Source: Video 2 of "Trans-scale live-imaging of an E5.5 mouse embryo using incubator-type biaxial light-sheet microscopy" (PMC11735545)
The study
The authors build a dual-view light-sheet microscope inside a two-layered incubator, test how imaging settings affect phototoxicity, and use it to film living early post-implantation mouse embryos, following tissue shape and individual nuclei.

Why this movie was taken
It is part of the test of long-term imaging. An R26-H2B-EGFP embryo, in which all cells express a green fluorescent histone marking nuclei (shown in grey), is held in collagen gel with embryo medium at 37°C and 5% CO2 and excited at 488 nm. These are optical sections; Video 1 is the matching maximum intensity projection. The two unlabelled panels are probably the two orthogonal views (vertical and horizontal) of one embryo; which is which is not marked. Images were taken every 5 min for 18 h. The caption says E6.5, while the related figure shows E5.5 and E6.5, so the starting stage is uncertain. No clock or scale bar is visible in the frames checked.

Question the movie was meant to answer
What happens to the embryo's size, shape, internal spaces and nuclei during prolonged repeated light-sheet imaging?

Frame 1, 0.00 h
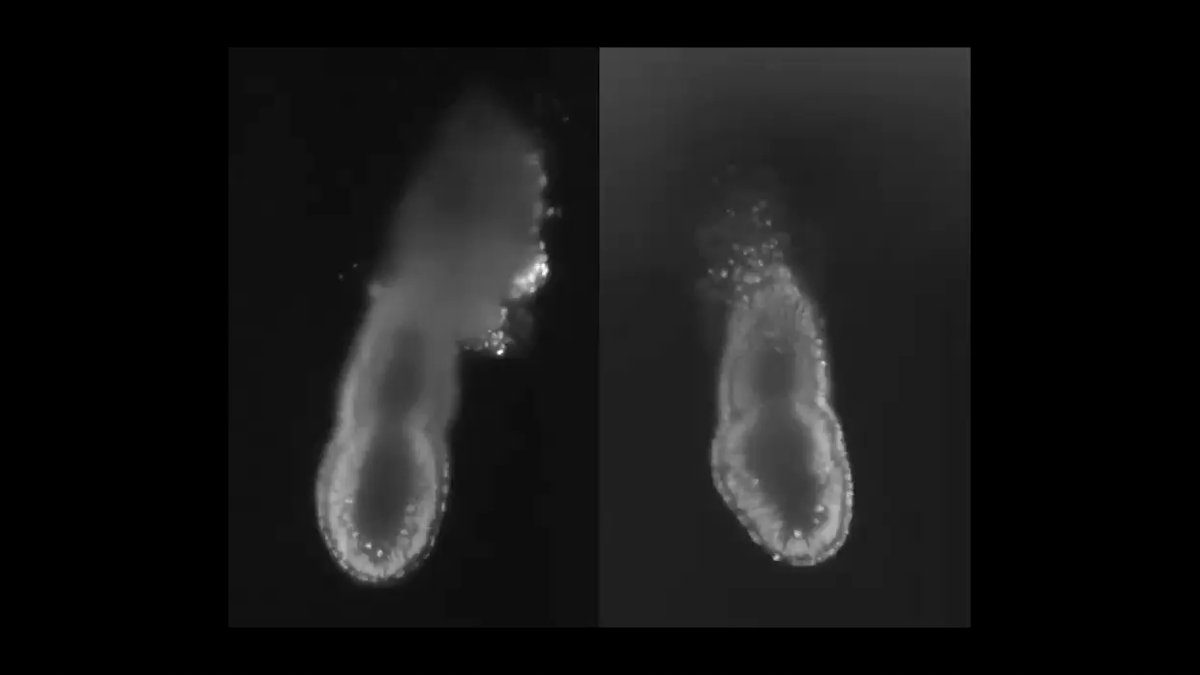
The embryo is an egg cylinder shortly after implantation. At its distal end the epiblast, the pseudostratified epithelium that will form the fetus, cups a fluid-filled cavity. Extraembryonic ectoderm continues the wall proximally, visceral endoderm sheathes both and nourishes them, and the ectoplacental cone caps the proximal end. H2B-EGFP marks chromatin in every cell, so dark interiors are lumen and compact bright spots are condensed nuclei, either mitotic or dying.

The embryo starts out well organised. A thin file of visceral endoderm nuclei lies outside the thick epiblast, and a waist marks the probable embryonic-extraembryonic boundary. The distal lumen narrows there and appears to continue into the extraembryonic region, which fits a proamniotic cavity that has already extended proximally. Several bright nuclei sit at the epiblast's luminal edge; in this epithelium nuclei normally move apically to divide, so many are probably mitotic, although one frame cannot exclude apoptosis. No separate mesoderm layer is evident, which suggests a stage before or around the onset of gastrulation. Bright clumps beside the cone are probably torn trophoblast or parietal yolk sac from dissection; the cone's interior is blurred by scattering.

Healthy embryos should grow, keep their lumen and keep dividing; light damage might instead stall growth, collapse the cavity or fill it with pyknotic nuclei.

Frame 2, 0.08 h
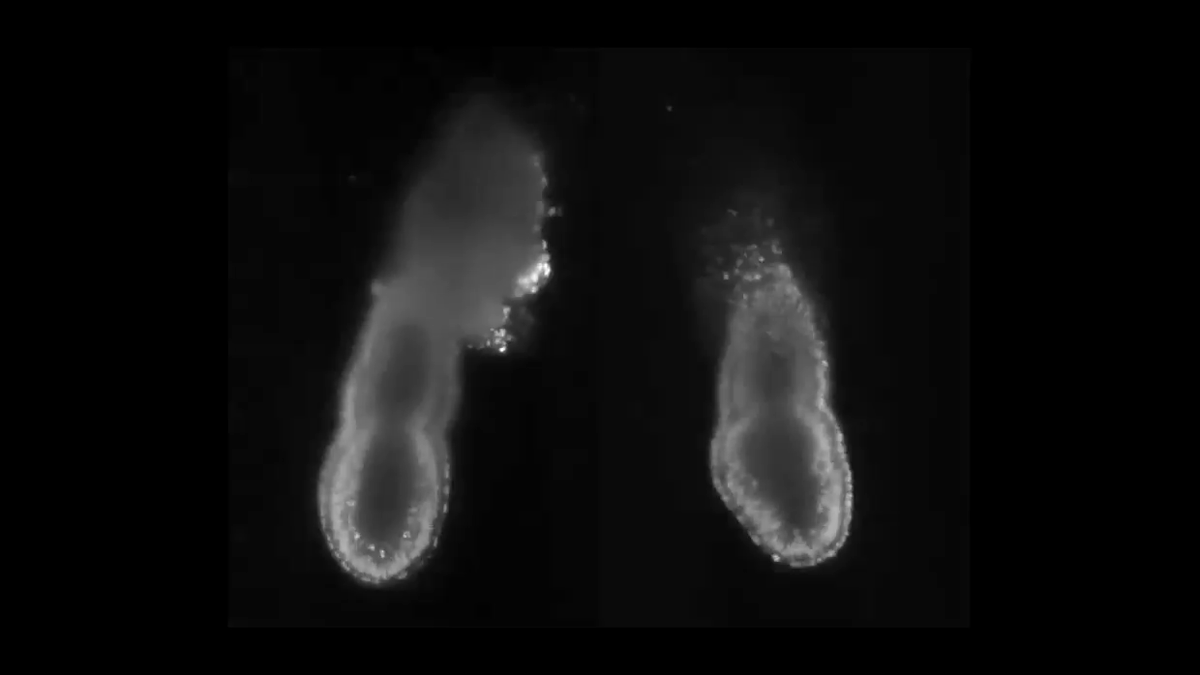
The embryo holds its architecture over these five minutes. The epiblast still encloses an open lumen, the waist at the probable embryonic-extraembryonic boundary persists, and visceral endoderm nuclei still form a thin outer file. Growth and tissue remodelling at this stage take hours, so this sets a baseline and says nothing yet about light tolerance.

In one view, several condensed nuclei remain at the distal luminal edge of the epiblast. Mitosis typically lasts tens of minutes and pyknotic nuclei can linger too, so their persistence fits either. In the other view, a few such nuclei near the distal tip are no longer distinct. Some cells could have finished dividing, but a slight shift of the embryo through the optical section is more likely, since several faded together and the nuclear texture around them also changed. The darker surroundings in that view reflect lower background, not lost H2B-EGFP. The clumps beside the ectoplacental cone stay in place.

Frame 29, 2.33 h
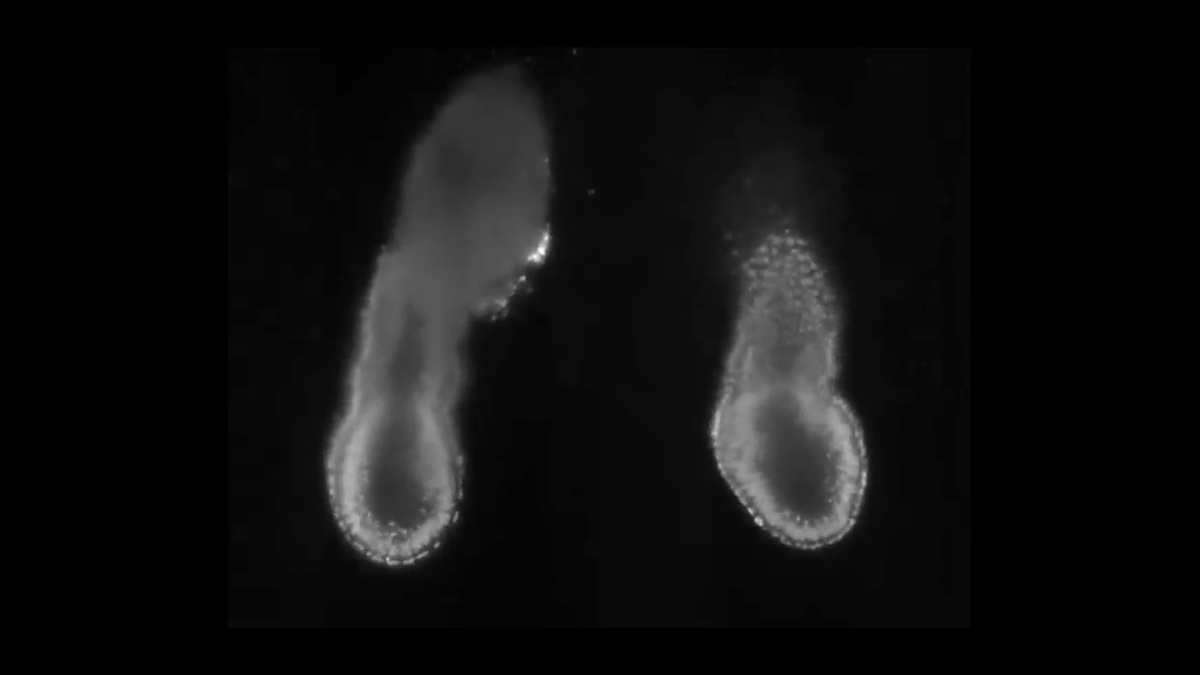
The embryo keeps its epithelial organisation through these two hours, and its epiblast is probably dividing. Around 0.25 h one compact nucleus at the distal luminal edge is replaced by two, which lie farther apart five minutes later, as expected of anaphase at the apical surface, where epiblast nuclei divide at this stage [PMC3704669]. Neighbouring compact nuclei also come and go, favouring mitosis over accumulating dead cells, although nuclei moving through the section could mimic this.

The epiblast cup becomes rounder and wider, by about 6% in one view and 11% in the other, while its lumen stays open and the waist sharpens. Because the embryo also shifts within the first hour, this is not yet firm evidence of growth. In one view the extraembryonic cavity gives way to scattered nuclei, as expected if the plane grazes that wall.

Visceral endoderm nuclei now form a cleaner file, separated from the epiblast by a thin chromatin-free gap that probably contains endoderm cytoplasm and basement membrane. Meanwhile the bright clumps beside the ectoplacental cone lose more than half their bright area. If they are torn or dying cells from dissection, they are probably being shed or breaking down, and the damage is not spreading.

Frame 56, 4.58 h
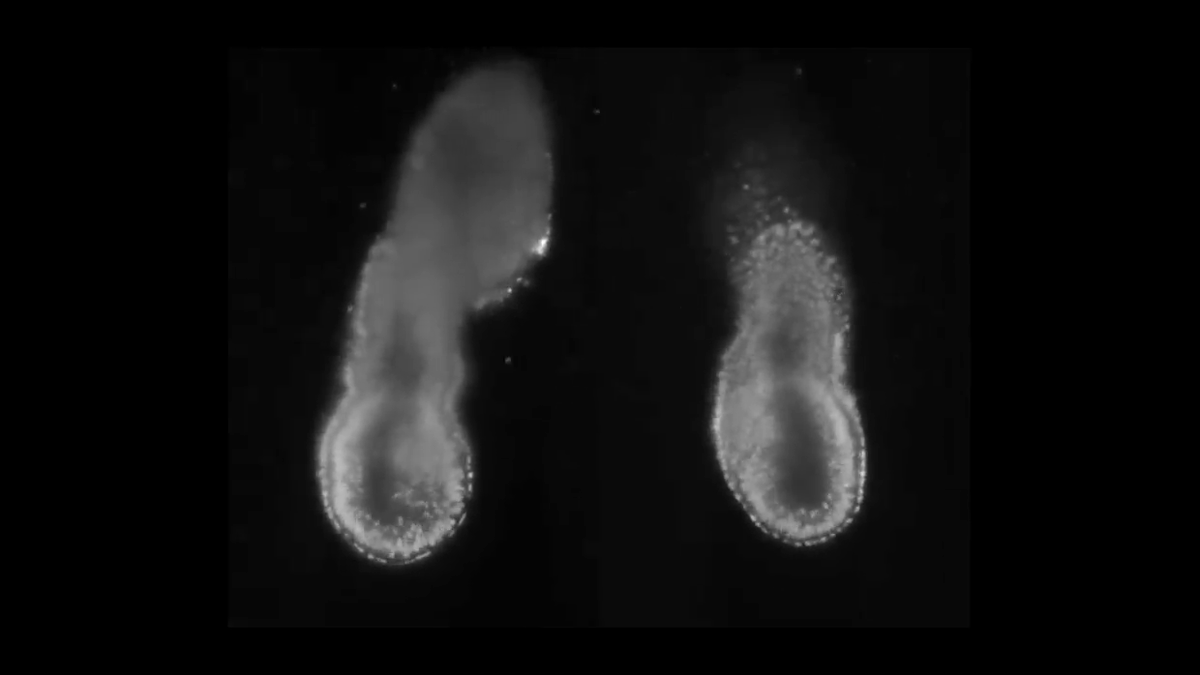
The epiblast wall now occupies more of the lumen in both views, steadily on one side only, while the rest of the cup keeps its ordered epithelium and open cavity. This asymmetry could mean local thickening, as when a primitive streak and mesoderm form. However, no boundary separates a new layer from the epiblast, and the extraembryonic cavity shortens in one view as more proximal nuclei enter the other, so a plane increasingly grazing the curved wall is more likely.

In the view where the wall fills in most, condensed nuclei appear scattered across the distal lumen from about 3 h. They probably lie on the apical surface, now seen partly face-on, where epiblast cells divide; dying cells shed into the cavity remain possible. The cup widens in this view but hardly in the other, so growth is still unproven. Visceral endoderm nuclei remain in an unbroken file, with no sign of general damage.

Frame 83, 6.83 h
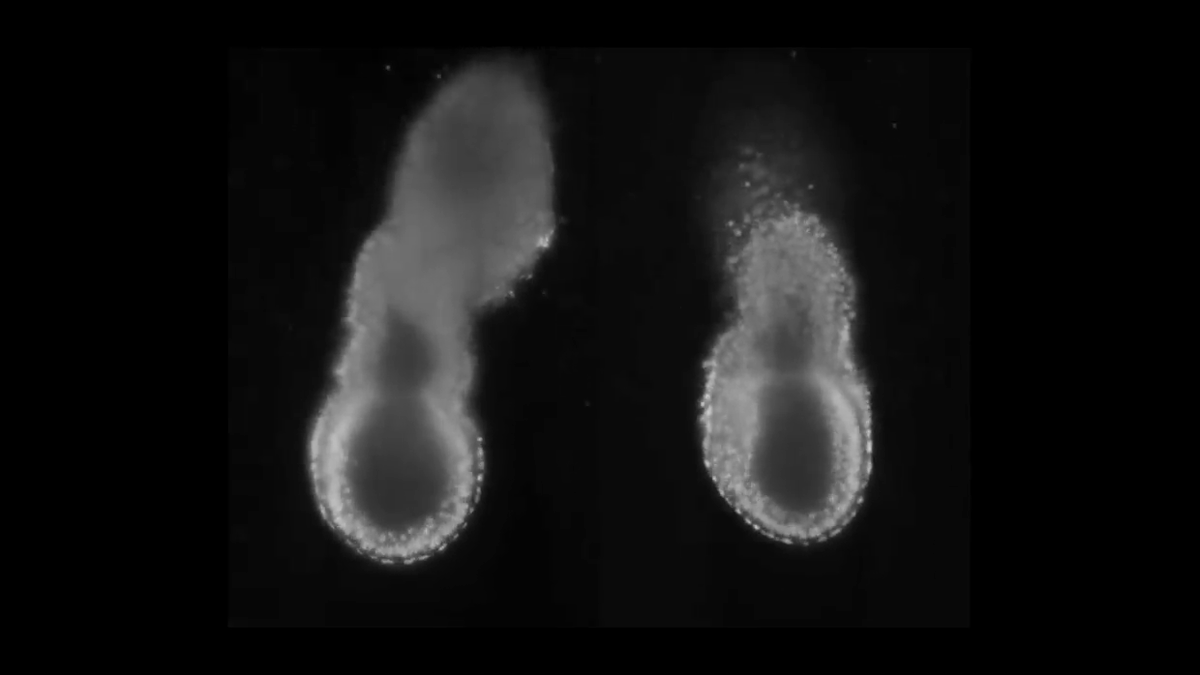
The embryo's cavities are opening rather than collapsing, and its cup is now wider by about 12% in both views. Two orthogonal sections widening together make real expansion more likely, probably from proliferation plus lumen fluid, although drift still contributes.

The one-sided mass in the epiblast lumen clears mostly between about 5.3 and 6.1 h, leaving an open cavity with an even wall. That is too fast for a thickened tissue to be dismantled, so the plane was probably grazing the curved wall, and the embryo has since turned or inflated past it. The scattered condensed nuclei vanish with it, which favours apical cells over shed dead ones. In the other view one flank stays thick, so a streak remains unproven. Visceral endoderm nuclei over this flank's proximal part turn conspicuously brighter from about 5.5 h, possibly through crowding or local division, though a changed plane could contribute.

The extraembryonic cavity also enlarges, and a faint band now separates it from the epiblast lumen. The band is only slightly brighter than the cavities and much dimmer than the walls, so a constricted junction caught partly in the section is likelier than a complete partition.

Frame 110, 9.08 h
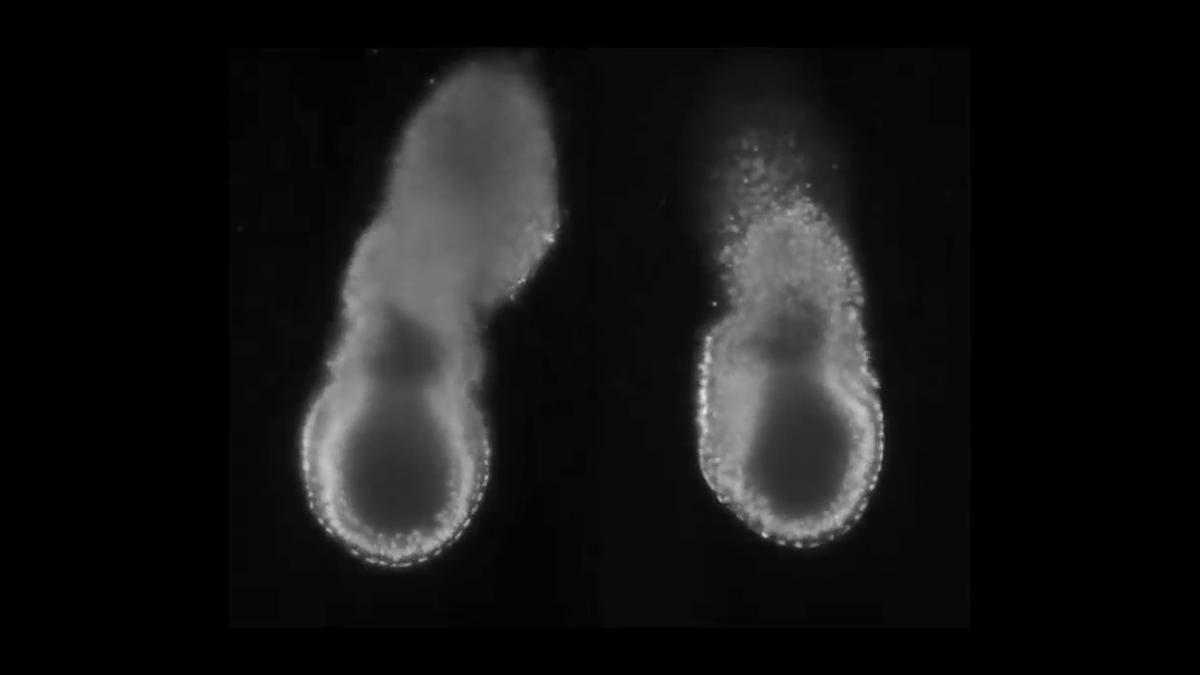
The embryo keeps expanding, mainly by widening around its lumen. The cup gains about 8% in width in both orthogonal views while its distal tip barely advances. This gradual, repeated gain makes real growth more convincing than drift alone. The epiblast lumen widens too, much more in one view than in the other, so fluid accumulation probably contributes alongside proliferation, and the extraembryonic cavity broadens as well. The faint band between the cavities persists, but still could be a partition or an obliquely cut constriction.

In one view, the epiblast cup becomes more lopsided. One flank stays thick proximally and tapers distally, whereas the opposite flank thins into a sharply defined epithelium. Unlike the earlier mass, this flank does not clear as the cup enlarges. A primitive streak, which begins as a posterior thickening near the embryonic-extraembryonic junction [PMC3163621], is therefore more plausible, but no ingressing cells can be followed and oblique sectioning could still exaggerate the thickness.

Visceral endoderm over the thick flank becomes a long file of crowded, bright nuclei ending at a proximal shoulder, while distally its nuclei stay flatter and more spaced. The regional difference is clear, its cause is not. The file remains largely continuous and condensed nuclei do not fill the lumen, so there is no sign of widespread light damage.

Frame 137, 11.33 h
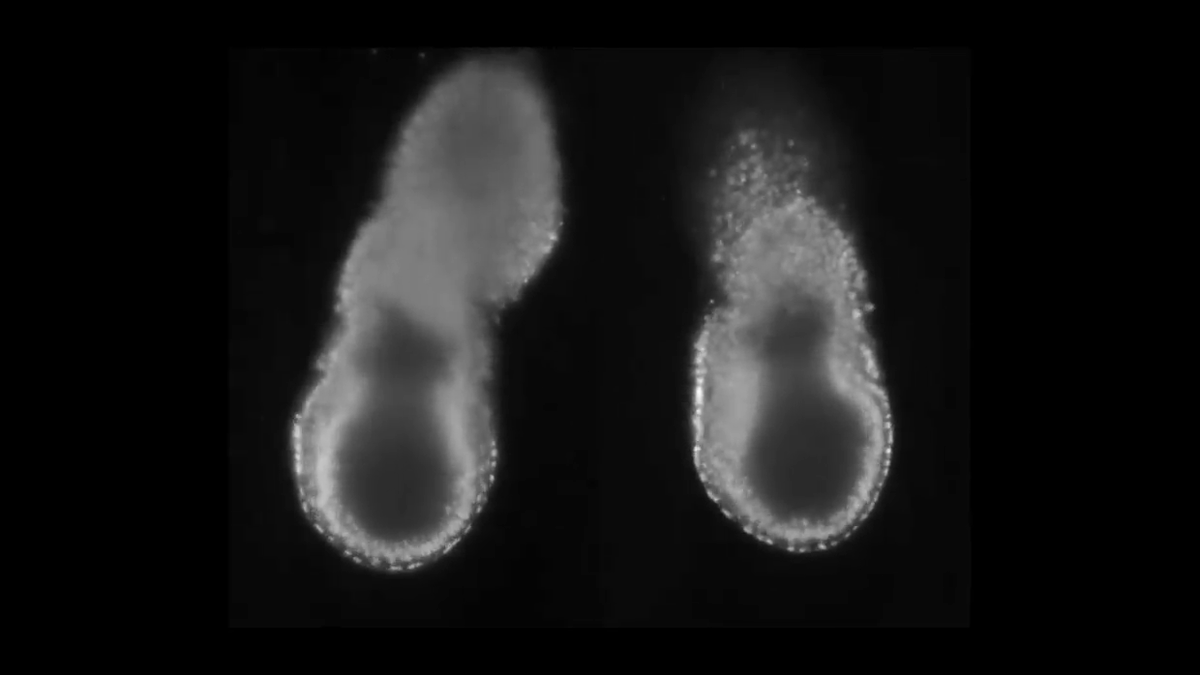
The embryo goes on widening, and its wall now looks increasingly like that of a gastrulating embryo. The cup gains a little under a tenth in width in both orthogonal views, gradually and with little distal advance. In one view the epiblast lumen widens clearly. In the other it barely does, so there the added width lies mostly in the wall, pointing to tissue growth as well as fluid.

On the persistently thick flank, a dense luminal band of epiblast now stands apart from a dimmer zone with looser nuclei beneath the visceral endoderm. The orthogonal view shows a similar dimmer zone on both proximal flanks, while the opposite flank of the first view stays thin. A posterior streak with mesoderm spreading to both sides would give this pattern, so gastrulation is now the likelier reading. Ingression cannot be followed, however, and scattering or oblique cuts could mimic a layer.

The extraembryonic cavity also broadens. Visceral endoderm stays largely continuous, and neither cavity fills with condensed nuclei.

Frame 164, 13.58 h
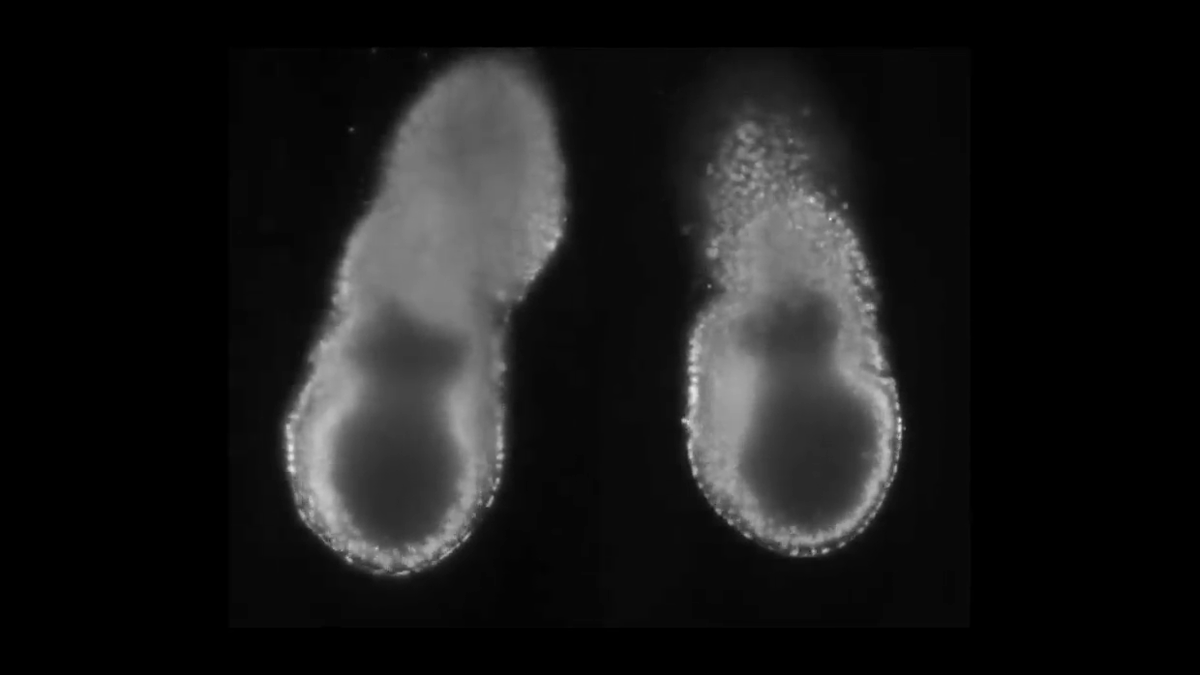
The embryo keeps expanding without slowing noticeably, and most of the added width is now in its cavities. The cup widens by roughly 7-8% in both views while its distal tip advances only slightly, and this time the epiblast lumen widens clearly in both. Fluid accumulation is therefore probably prominent, but the thin flank hardly thins as it spans a larger perimeter, so the tissue must also be growing, presumably by proliferation.

The thick flank keeps its dense luminal band over a dimmer zone beneath the visceral endoderm. Its persistence supports a streak with mesoderm, still without visible ingression. On the opposite, probably anterior, flank, the embryonic-extraembryonic junction becomes a sharper crease as the epiblast bulges outward faster than the wall above it.

The extraembryonic cavity also broadens, reaching over the proximal end of the thick flank in one view; no separate exocoelom or amniotic fold can be resolved. Visceral endoderm remains largely continuous and the lumen stays free of accumulating condensed nuclei, so there is still no sign of severe light damage.

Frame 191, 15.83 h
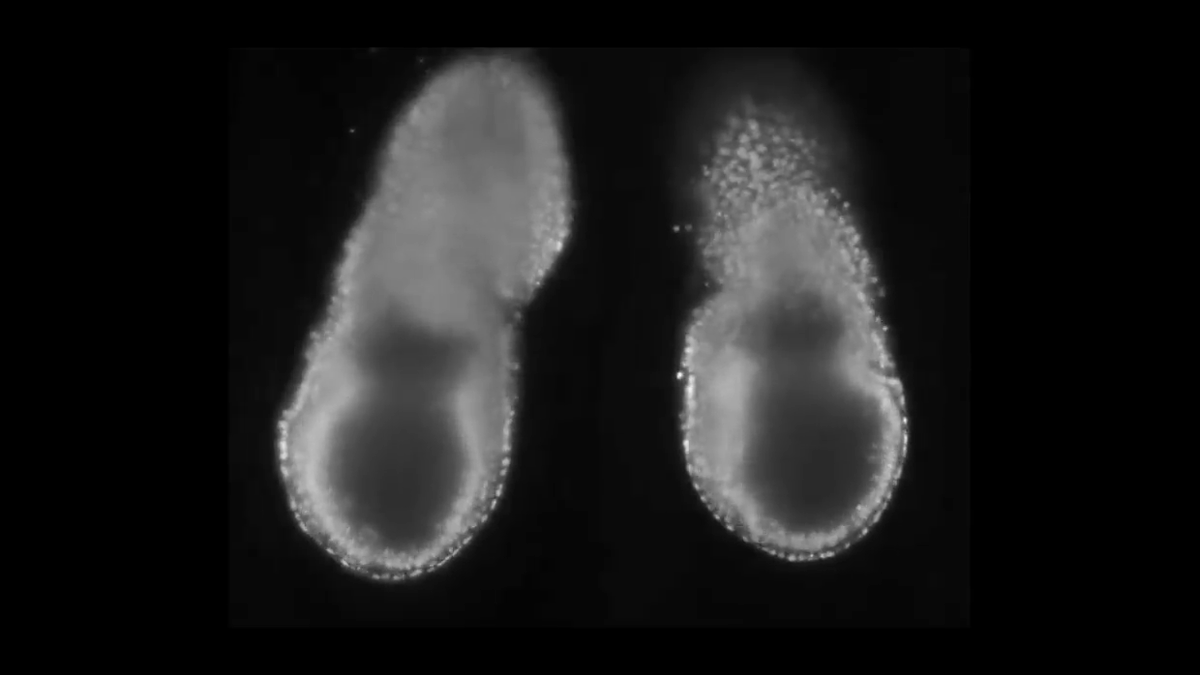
The embryo keeps growing, but more slowly: the cup widens by about 4-6% across the two views, with little distal advance. The added width comes from different places in the two planes. In the view that contains the persistent thick flank, the epiblast lumen hardly widens, while that flank thickens by up to about a tenth and its looser outer zone of nuclei reaches further distally. In the orthogonal view the lumen accounts for most of the gain, and both walls, including the dimmer layers beneath the visceral endoderm, stay nearly the same thickness. Mesoderm added by ingression would explain thickening concentrated on a posterior flank, while fluid would explain the lateral widening. No cell can be followed, however, and a drifting section could contribute.

The probable anterior junction folds into a deeper notch as the epiblast bulges past it. The extraembryonic cavity does not clearly enlarge, and its outline softens, perhaps through deeper scattering.

From about 14.5 h, a small cluster projects from the distal epiblast into the lumen, and from about 15.6 h another appears further up the same flank. These could be local folds or extruded cells. They stay localised, and the visceral endoderm remains largely continuous, so widespread light damage is not evident.

